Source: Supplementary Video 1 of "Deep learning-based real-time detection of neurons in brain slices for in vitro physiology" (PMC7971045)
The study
The authors train a neural network (YOLOv3, one class, 'neuron') on hand-annotated images of acute mouse brain slices, mainly layer 5 cortex, and test whether it can pick out healthy neuron cell bodies for patch clamp recording.

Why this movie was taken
To show the detection software applied to live camera images of a slice. The tissue is unstained and label-free, imaged by infrared differential interference contrast (DIC) with a 40x, NA 0.8 objective; grey levels are optical contrast, not a fluorescent marker. Slices in the study's recordings were 300 µm coronal sections from male C57BL/6 mice, P31-P46. The movie opens with a title card, then shows a single field; a printed label reads 'Moving upward out of slice (in z)', so changes there may come from refocusing rather than from cells moving. Any boxes drawn on the image are software predictions; in a related figure the number on a box is the network's confidence (0 to 1). Which network was used here is not stated. No clock or scale bar is seen in the frames supplied.

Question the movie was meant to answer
Which objects, if any, does the software mark as neurons in the live image, and how do the marks behave as the view changes?

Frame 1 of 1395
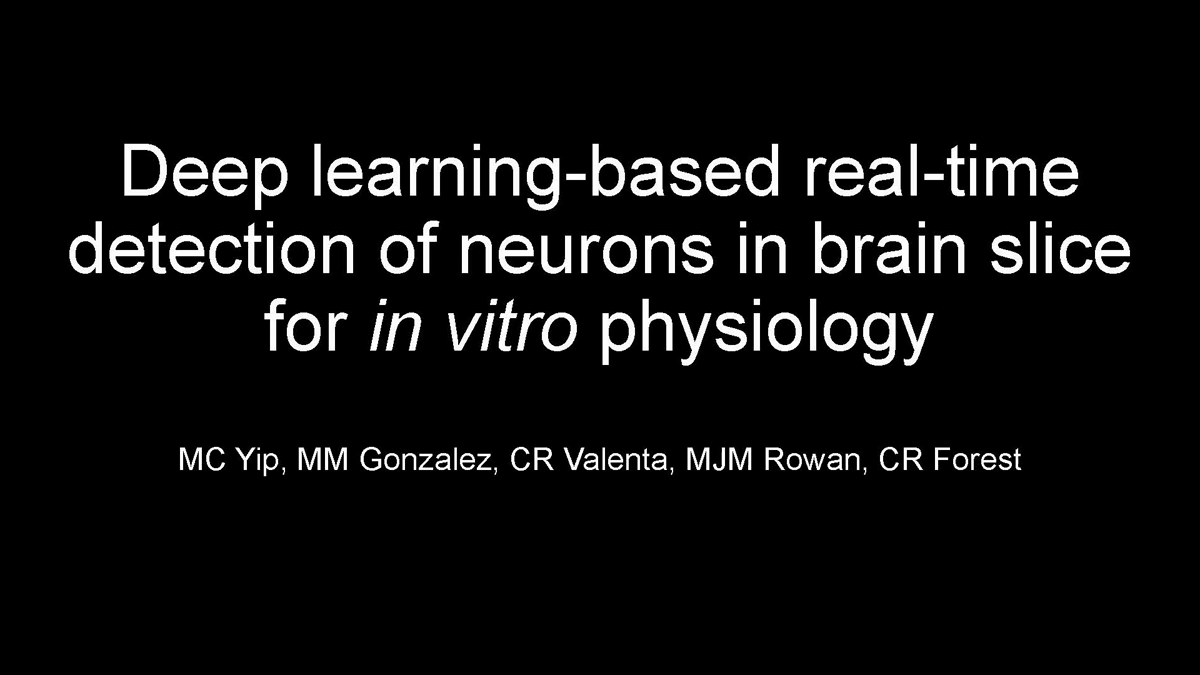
The system is an acute slice of mouse cortex, kept alive outside the animal so that single neurons can be patched. In layer 5, large pyramidal neurons send an apical dendrite toward the pia and basal dendrites sideways; interneurons, glia and capillaries lie among them, packed in a dense neuropil of axons, dendrites and synapses. A healthy neuron spends ATP on its sodium-potassium pump to hold its ion gradients, resting potential and volume. Cutting severs processes and injures cells near the surface: in slices generally, dying neurons swell and show a prominent nucleus, or shrink into dark, hard-edged bodies, while healthy somata look smooth with soft borders.

Without any stain, DIC turns gradients in optical path, set by refractive index and thickness, into relief, so a soma stands out only when its membrane and cytoplasm differ enough from the surrounding neuropil near the focal plane. The experiment asks whether a network can use those cues to pick out neurons as focus moves up through the slice. A box will therefore be a prediction from appearance, not a test of viability or firing.

This frame is only the title card, so no tissue is visible yet and the state of the cells cannot be judged.

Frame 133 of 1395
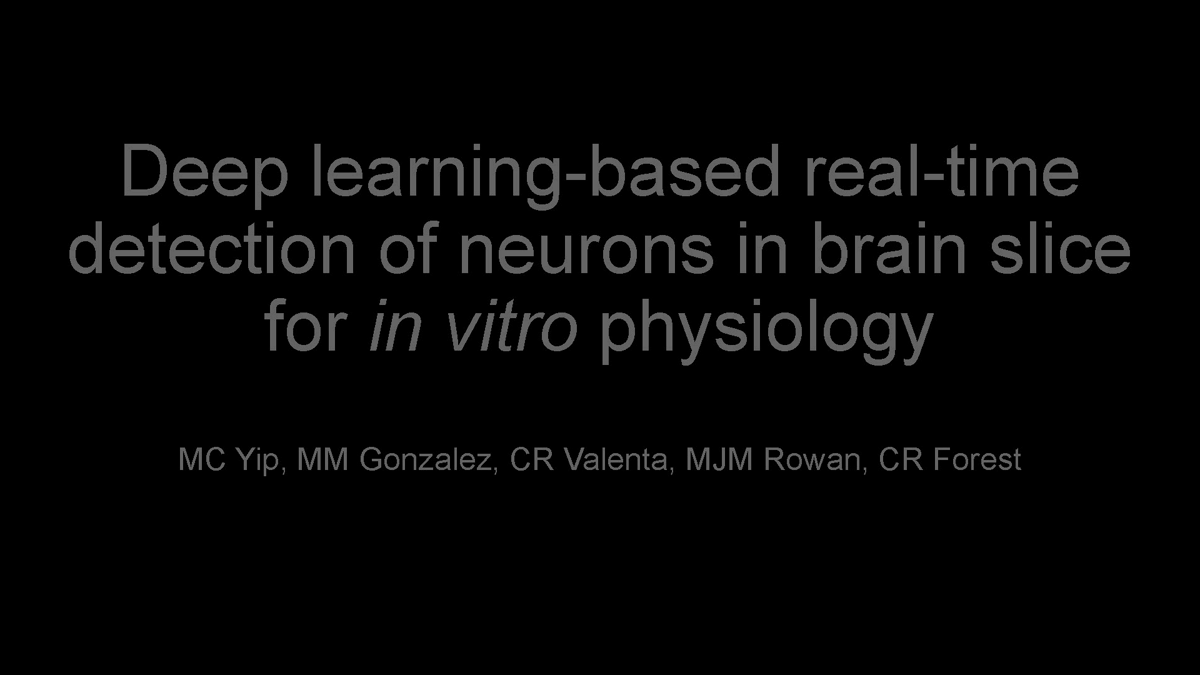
The slice itself has not yet come into view: the title card is only fading out, so this interval says nothing about whether the neurons are intact, swollen or dying, and no soma has been offered to the detector. The dimming is a video edit, not a change in tissue contrast.

When the tissue appears, the useful first reading will be how deep the focal plane sits. In acute slices generally, cells nearest the cut faces took the most damage, while those some tens of micrometres in are more often intact but give weaker relief, because the overlying neuropil scatters light. Since the focus is labelled as moving upward out of the slice, the view should probably pass from deeper, blurrier somata toward the more injured surface layer, and predictions may change with that shift even if every cell stays still.

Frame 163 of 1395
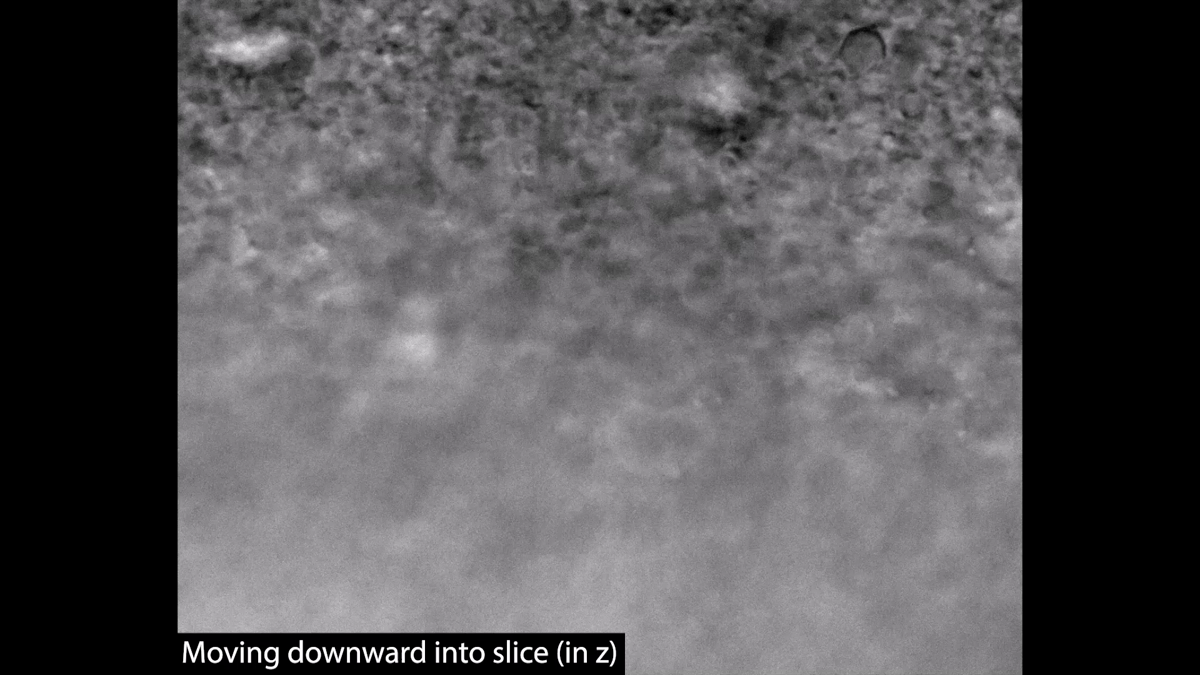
The cut face of the slice is now in view, and the tissue looks like surface neuropil: a coarse, granular mat, probably of severed axons and dendrites, synaptic endings and glial processes, whose membranes bend light enough to give fine relief. Only one side of the field is sharp and the other fades to a smooth haze, so the face is probably tilted or uneven, with the focal plane still in the bath above the blurred part.

No smooth, soft-edged soma stands out, and the software has marked nothing, which fits a layer where slicing has opened or killed many cells. One thin, hard-edged ring in the sharp zone could be a swollen, dying cell or its nucleus, though a vessel profile or debris is possible. The blurred bright patches may be cells or debris out of focus.

The label reads "Moving downward into slice", so my earlier expectation of starting deep was wrong: this pass should approach healthier cells.

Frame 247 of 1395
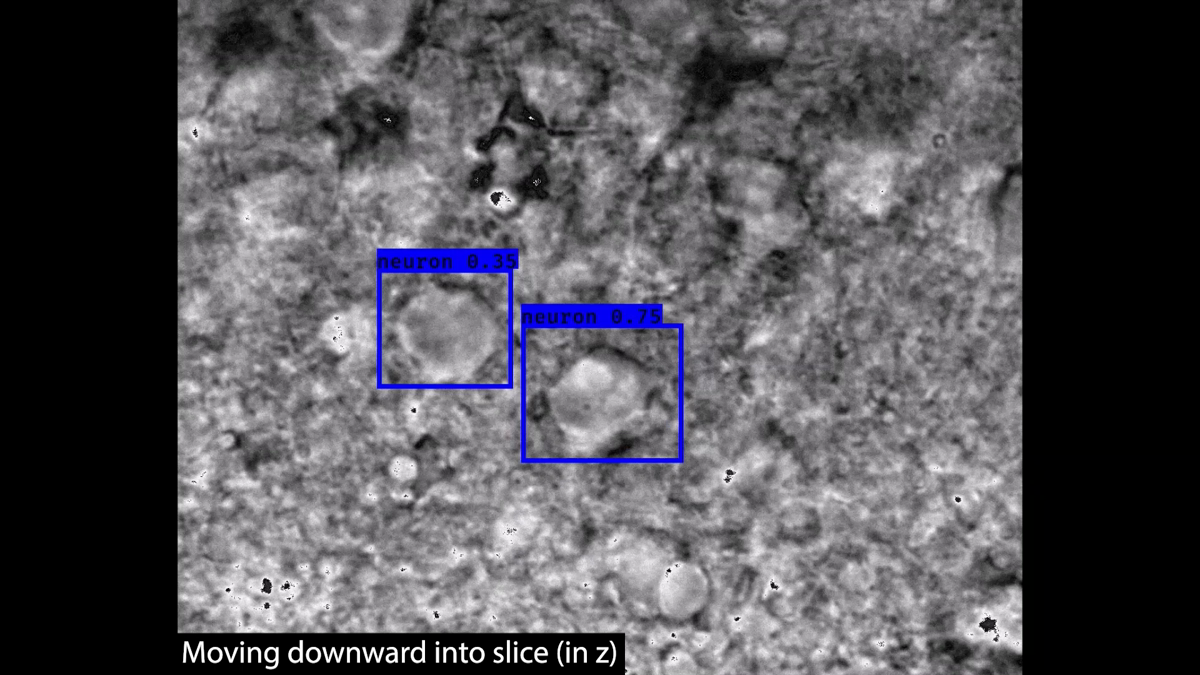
The focal plane has passed through the cut face and reached the first neuron-like somata, probably large layer 5 cells whose bodies survived just below the damage. The neuropil sharpens progressively across the field, supporting a tilted or uneven surface. Angular, very dark bodies with short stubs come into focus, which fits shrunken, dying cells, though torn processes or vessel fragments could look similar. Small smooth spheres are probably swollen, beaded processes or blebs. The earlier thin ring is gone, so it was probably a shallow bleb or debris.

Two rounded somata first show as granular pale patches, probably their upper surfaces. The more angular one is boxed at 0.43 while its interior is still granular but its outline has begun to darken, then rises to 0.75 as the body smooths; the flatter, rounder disc is boxed only once smooth, at 0.35, and could be a swollen cell or a prominent nucleus. A border against the neuropil therefore seems enough to earn a weak mark, and neither score proves health. Another smooth, round profile deeper in the tilted side stays unmarked. Black-and-white specks are probably contrast clipping, not organelles.

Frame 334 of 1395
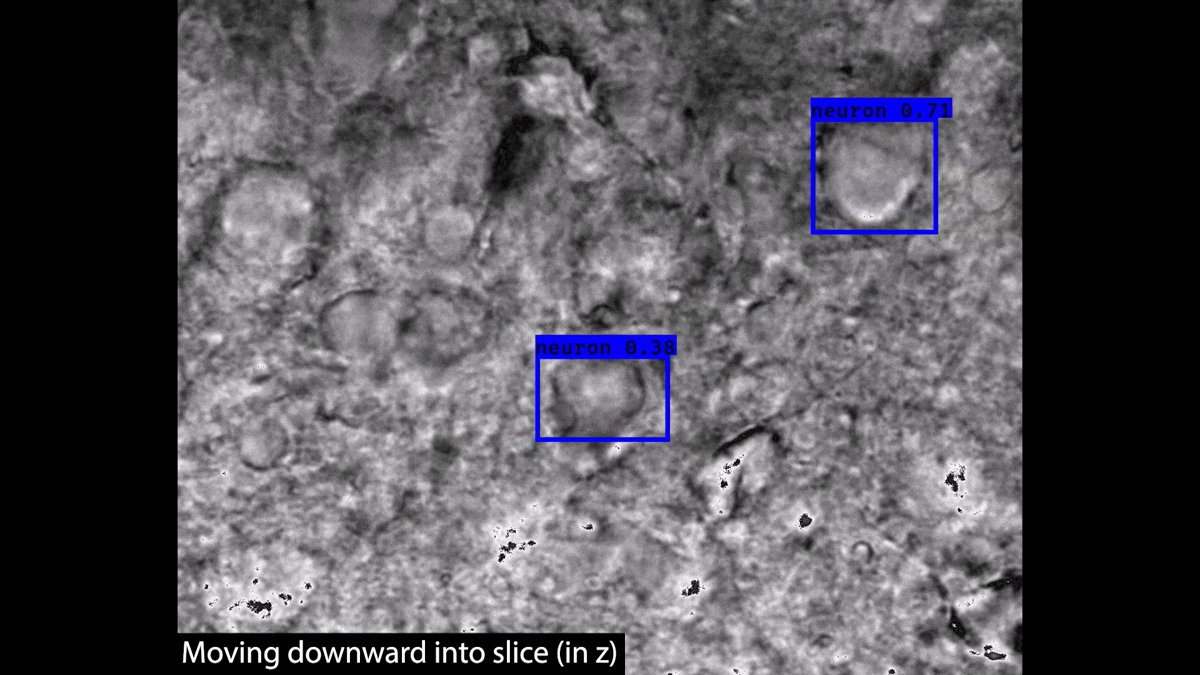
The neurons are staying in place while the focal plane sections them from upper cap to equator to underside. The large central soma keeps a smooth interior and a strong border while its score holds near 0.77-0.88; the score falls to 0.38 as the edge weakens near its lower surface. Its rounder neighbour rises from 0.35 to 0.72, so that first score probably reflected a shallow section, but it then slides to 0.41 and drops out once while its border is still distinct, before fading for good. Its weaker mark therefore depends on more than sharpness; swelling remains possible.

A third soma repeats the sequence: a granular pale patch becomes a smooth body with a bright rim, boxed at 0.36, then 0.80, and now 0.71. This supports reading such patches as upper caps. A further bright-bordered soma, cut off by the edge of the field, is marked only briefly at 0.31. An elongated, smooth-bordered cell beside the third soma, perhaps a neuron or proximal dendrite, passes through focus unmarked.

Deeper round profiles, probably more somata, now emerge unmarked. A dark-edged body with a thin extension could be a damaged neuron or a capillary fragment.

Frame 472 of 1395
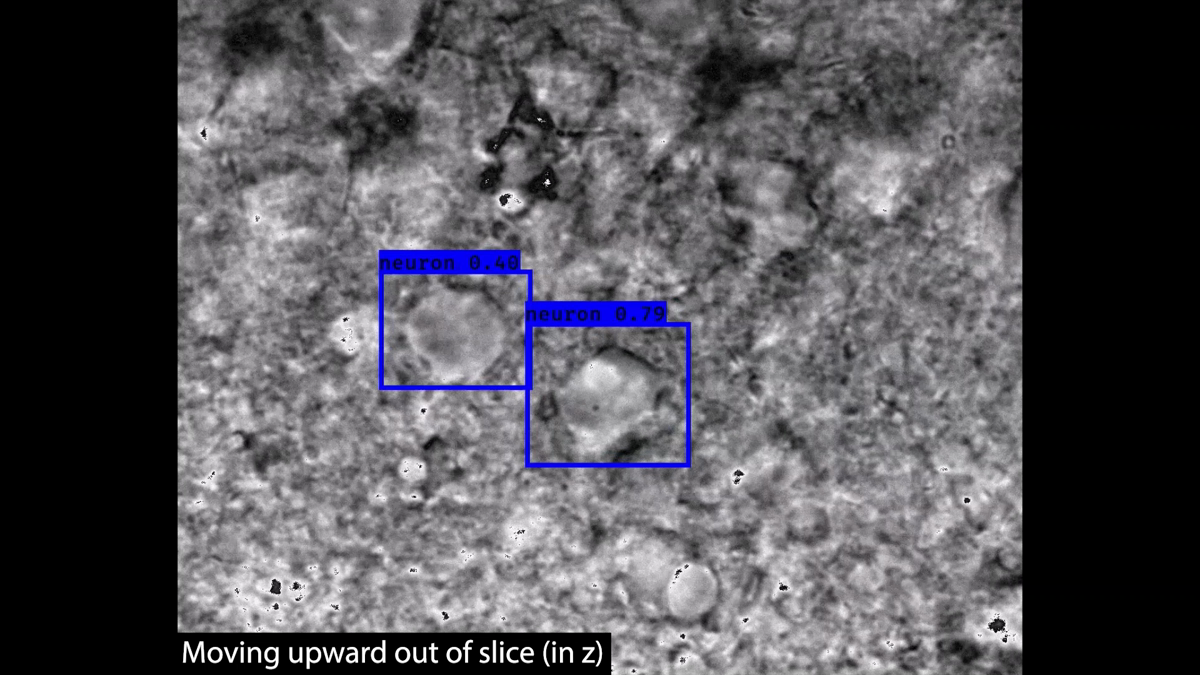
The neurons held position while focus reached its deepest point and turned back, shortly before the label changes to "Moving upward", so this is the same tissue sectioned in reverse. At depth, two of the profiles that had emerged unmarked, a large soma and a smaller neighbour, gained boxes as smooth bodies with definite borders (up to 0.76 and about 0.67), while the central soma dropped below threshold. On the way up those two lose their boxes, and the central soma returns, peaking at 0.94 at its sharpest edge, then 0.79 as its upper part grows uneven and bright.

Its rounder neighbour is marked again, reaches 0.71, then falls to 0.40 as a granular pale cap, supporting the idea that its first 0.35 came from a shallow section. The upper soma stays boxed through the deepest views and loses its box only as its cap comes up. This repeatability argues against rapid swelling or collapse, though it does not prove health. The elongated smooth cell beside it sharpens again and is now marked, but only briefly and at 0.37. Since it passed unmarked on the way down, it sits near the limit of what the network accepts, and it could be a narrow neuron or a thick dendrite. Angular dark bodies, probably surface damage, are returning.

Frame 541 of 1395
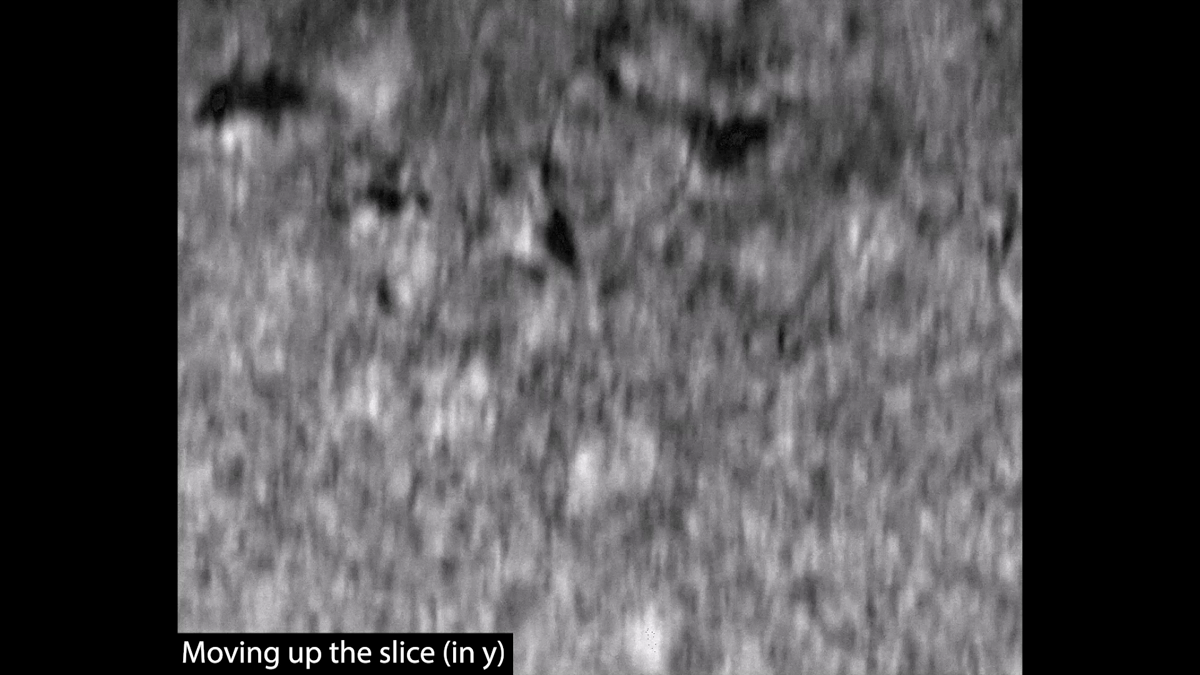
The slice's injured surface layer has come back into focus, and the two boxed somata are left just beneath it. Both neurons are still marked as focus rises (the rounder one at 0.45), then lose their boxes as smooth body and border give way to granular pale patches, now probably their caps seen through overlying neuropil.

Above them, the angular dark bodies sharpen. At least one carries a long, tapering process, which favours shrunken, dying neurons with remnant dendrites over loose debris, though a glial cell or capillary fragment remains possible. In sliced neurons generally, calcium overload and energy failure can lead to such condensation. Small rings and spheres nearby are probably blebs. None of these is boxed, as hoped of a detector trained on healthy cells.

Focus then pauses, and the cells hold their shape and place. Finally the stage starts travelling in y: the streaked softening is motion blur, not swelling, and no neuron is marked in it.

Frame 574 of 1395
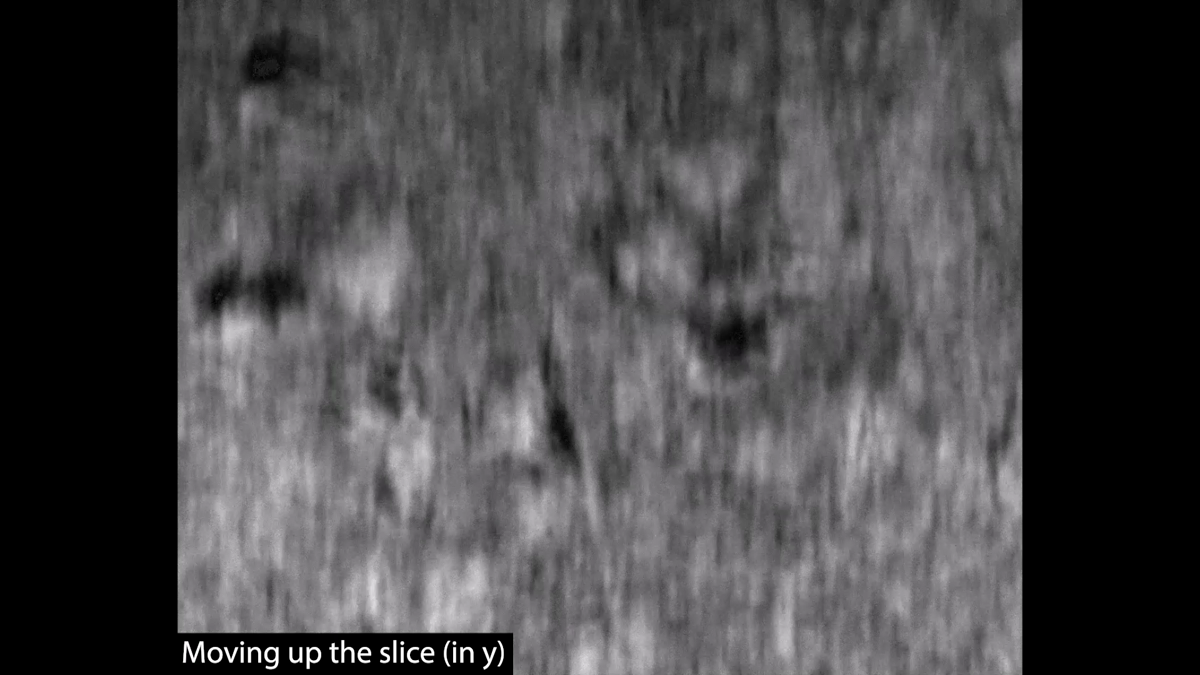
The injured surface layer is being carried sideways as one sheet: the dark bodies, the pale caps of the deeper somata and the surrounding neuropil all shift together with unchanged spacing, so the stage is moving and no cell is migrating or contracting.

In a brief, near-still moment, one dark body resolves into several angular lobes with thin processes beside it. This fits a shrunken neuron breaking up, although a cluster of glia or torn capillary remains possible. Thin, empty-looking rings nearby are probably membrane blebs. The tapering cell also has a pale, straight process at its lower end, probably a remnant dendrite; it runs close to the direction of travel, so smear may exaggerate its length.

Another dark body then enters from the adjoining tissue, so the damage extends beyond the first field. Nothing is boxed, even in the sharp moment, probably because the plane lies above the intact somata; during travel, blur also hides their borders.

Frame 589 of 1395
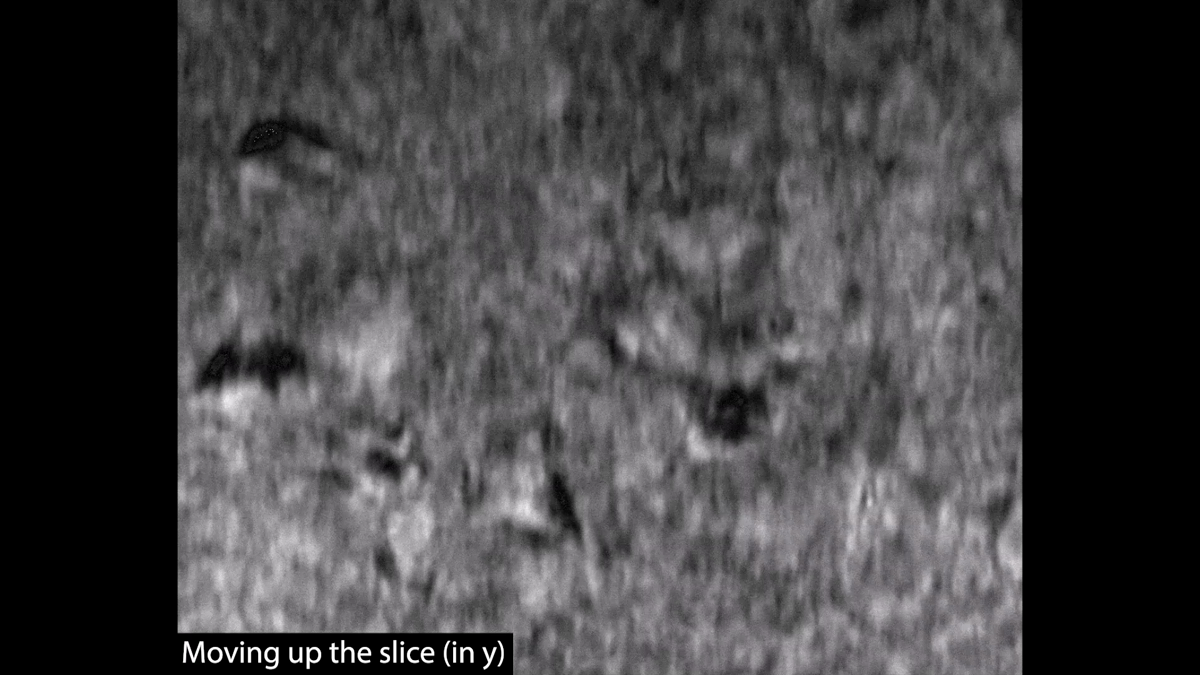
The damaged surface cells keep their shapes and spacing while the stage carries them further. The view holds nearly still, then all of them shift together, so no cell is moving or contracting by itself.

As the streaking eases, the dark body that had just entered resolves into a hard-edged, curved profile with a thin arm tapering to one side. This fits a shrunken neuron keeping a stump of dendrite, though a capillary fragment or a glial cell such as a pericyte could curve the same way. The paired dark body still looks like two joined lobes, and the multi-lobed one is again clumped, with small rings beside it that are probably blebs.

The pale process below the tapering cell now looks shorter and fainter, so smear did exaggerate its length, and the pale profile near the small dark cluster rounds up for the same reason, not through swelling. Nothing is boxed even with sharper detail, which supports a focal plane still above the intact somata.

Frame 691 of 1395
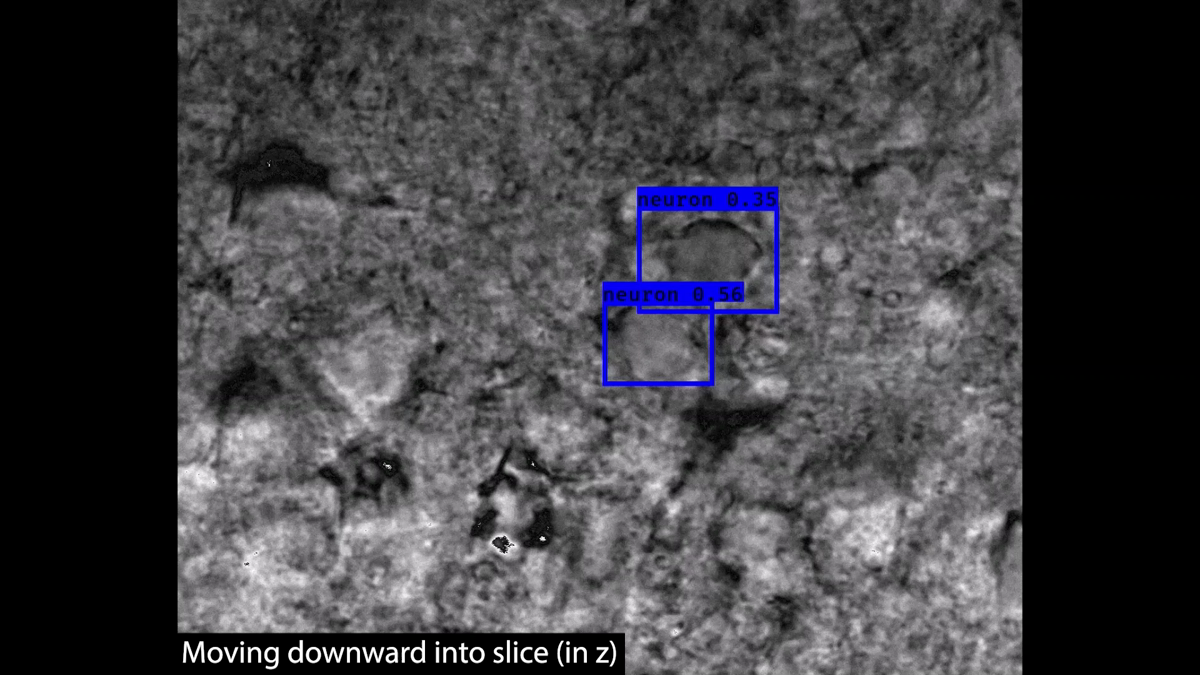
Two neighbouring somata just under the damaged layer come into section as the stage stops and focus descends, before the label changes to "Moving downward". They lie in fresh tissue, but about half of this view is the first field carried across it, so the other dark bodies here are the same cells seen before. Both somata begin as uneven pale patches, again probably upper caps. The upper one gains a smooth interior and dark rim first and is boxed first, at 0.51; it then drops out as the lower is boxed at 0.56, and returns at only 0.35. Beside the upper soma, a thin-walled sphere sharpens and fades unmarked, probably a bleb or swollen remnant.

The multi-lobed dark body becomes one compact, angular body with a tapering process, the form it had at this depth in the first pass. This weakens my reading of a neuron breaking up: the lobes were probably the uneven top of a single shrunken cell, though a glial cell remains possible.

Another pale patch takes on a triangular outline with a bright border, probably a pyramidal soma narrowing into a dendrite. It is the soma that was cut off by the edge of the first field, and is still unmarked here. Such changes fit optical sectioning of stationary cells, with injured and smoother cells intermingled near the cut.

